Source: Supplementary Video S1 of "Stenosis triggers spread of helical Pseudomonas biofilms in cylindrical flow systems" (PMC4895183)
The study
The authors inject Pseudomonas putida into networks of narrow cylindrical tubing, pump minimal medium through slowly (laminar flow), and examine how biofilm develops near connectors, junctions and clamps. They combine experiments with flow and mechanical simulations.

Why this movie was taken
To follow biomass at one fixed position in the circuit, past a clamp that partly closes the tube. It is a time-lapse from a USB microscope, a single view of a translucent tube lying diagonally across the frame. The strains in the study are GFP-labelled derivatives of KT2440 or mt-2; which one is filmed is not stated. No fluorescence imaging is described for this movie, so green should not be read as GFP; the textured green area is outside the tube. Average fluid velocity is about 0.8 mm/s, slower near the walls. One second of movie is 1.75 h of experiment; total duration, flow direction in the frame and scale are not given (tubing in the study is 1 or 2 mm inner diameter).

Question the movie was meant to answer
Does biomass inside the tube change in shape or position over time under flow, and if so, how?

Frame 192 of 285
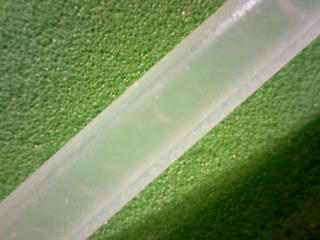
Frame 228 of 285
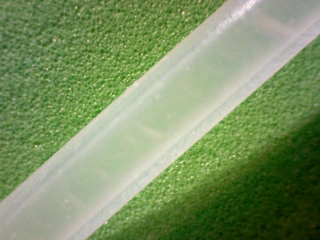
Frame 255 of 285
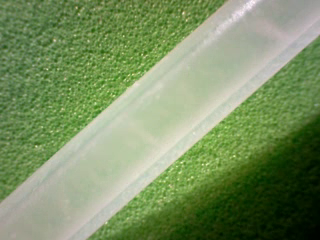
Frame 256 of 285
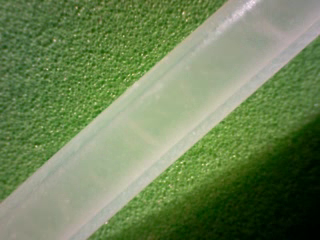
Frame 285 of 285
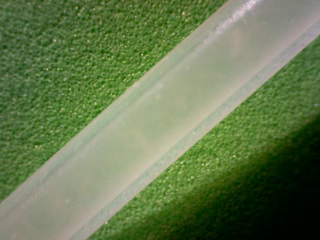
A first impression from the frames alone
The broad band pivots: its lagging end comes off the wall, swings past the other end, and the band nearly settles. After hours of slow creep, the band reverses its slant and its centre moves forward by about half the bore in about eight frames (about 25 to 30 min if playback is 25 to 30 frames per second). It then almost stops. It stays one piece through intermediate positions and does not wash away. Inference: an adhesive anchor at one wall failed and stored strain or drag carried that end forward until other attachments caught it. This would be partial detachment, a step between creep and loss. The background describes shape change in general but not an anchored band pivoting. Alternatives are a brief flow pulse, a bubble, or rotation of a three-dimensional thread about the tube axis, which would look like a pivot in one projection.

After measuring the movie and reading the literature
Biofilm strand swings past upright, then slows
In one of four tracked strands of a bacterial thread inside a tube, slow creep gave way to a tipping over about six frames in which the trailing end overtook the other and drew away from the wall, part of the strand left view, and slow motion resumed; why it let go is untested.

What could not be tested comes first. There is no second view, pump log, higher-rate original or mutant, so wall contact, its failure and the fate of the missing part are inferred. The event is abrupt in one of four tracked bands, in one tube.

A biofilm thread past a clamp appears as pale bands crossing the lumen. The band nearest the end where biomass enters creeps with its lower-wall end trailing, then tips. Its centre advances 0.19 px/frame over frames 252-268, 3.4 over 268-274 and 0.62 afterwards. The slant passes through -9, -1, 1, 19, 24, 34 and 45 degrees on consecutive frames, so one patch did not fade as another appeared. The centre ends half a projected bore further on. Background and specks stay fixed.

The first reading needs correction. The trailing end was catching up from about frame 258. The upper end also moves 23 px, so there is no fixed pivot. Wholeness is not shown: between 272 and 274 lower-half signal falls from 10.0 to 2.4 with no gain above, and total signal drops about 40%. Part was lost, or turned into a dimmer depth; the apparent withdrawal from the wall could partly be this loss. The band slows but does not stop.

The best explanation, at 55%, is that one turn lost its hold at the lower wall and tipped until something held it. Rotation about the tube axis alone cannot move both ends along the tube. The main rival is elastic overturning without adhesive failure: simulated threads with a merely repelling wall also develop overhanging loops, though stepwise playback gives no timing. Breakage may contribute.

Evidence on the other bands is mixed. B moves only 2 px and never reverses. But E, downstream, advances about 4 px at 269-273, and C reverses faintly near the same time, so a shared disturbance is not excluded. D turns slowly, without a jump, and its later fits scatter. Slant reversal is thus three of four at most, one of them clear. The other movies opened are simulations and cannot test repetition.

The paper states that threads attach at certain points, twist and move downstream, and calls Movie S1 slow. Figures 2-7 and S5 were opened; none shows this event. The nearest outside result opened is creep then accelerated failure in streamers. What is left as new is one measured tipping with slant reversal, of an ordinary mechanical kind.

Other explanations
1. Elastic overturning or loop competition in a growing thread without adhesive failure (23%). For: the paper's model treats the wall only as a barrier yet gives steepening and overhanging loops (S2); C and D also change slant, D slowly. Against: strong acceleration of A; but S2 updates in steps, so it cannot test timing.
2. Partial breakage, lower half washed away, remnant settling (13%; may accompany the best explanation). For: about 40% signal loss, at 272-274. Against: the lower end travels nearly intact to 271-272.
3. Shared disturbance: pump change, knock or passing clump (6%). For: E moves about 4 px at 269-273 and C reverses near the same time. Against: B moves only 2 px; A takes about 6 frames and was already accelerating. No pump log.
4. Pure rotation about the tube axis (2%): would leave positions along the tube unchanged, but both ends advance 23-35 px. Rotation combined with advance is not excluded.
5. The band itself being a bubble; fade of one patch and appearance of another; codec or camera jump (1% together): slow motion, continuous intermediates, fixed specks.

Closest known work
Nearest: PMC4895183 (source, opened): same movie, point attachment, slow downstream motion, twisting; lacks rapid tipping and slant reversal. Nearest outside it: PMC4997318 (opened, passages): bacterial streamers in creeping flow go quiescent, creep, then accelerate to localized necking failure, with 'temporary secession of creep and then sudden resumption'; same: creep then acceleration under steady flow; differs: pillar-held floc streamers, failure far from walls, no tipping. Left as new: one measured tipping with slant reversal and resumed slow motion in a wall-hugging thread. PMC11735801 (opened, passages): leaning-pillar microcolonies and streamers, some detachment, scans every 12 h; no pivot. PMC8352988 (opened, passages): model of viscoelastic biofilm migrating in shear, without detachment. PMC13588192 (title and abstract only): elastic helices buckle smoothly or snap; mechanical analogue. Biofilm rolling and stick-slip are recalled from memory, not found in the searches, so only a lead.

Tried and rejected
Camera shift; splice or codec jump (steps in 264-276 small, refresh only at 276/277); pure rotation about the tube axis; cross-fade. Large global flow pulse judged unlikely from B, but not fully rejected because E and C also change. Fixed-window lean fit lost A after 273, so the moment-based fit was used for A; D's lean is unreliable after 256. S2 rejected as a timing control because it updates in steps. Blob sums for C are near the detection floor.

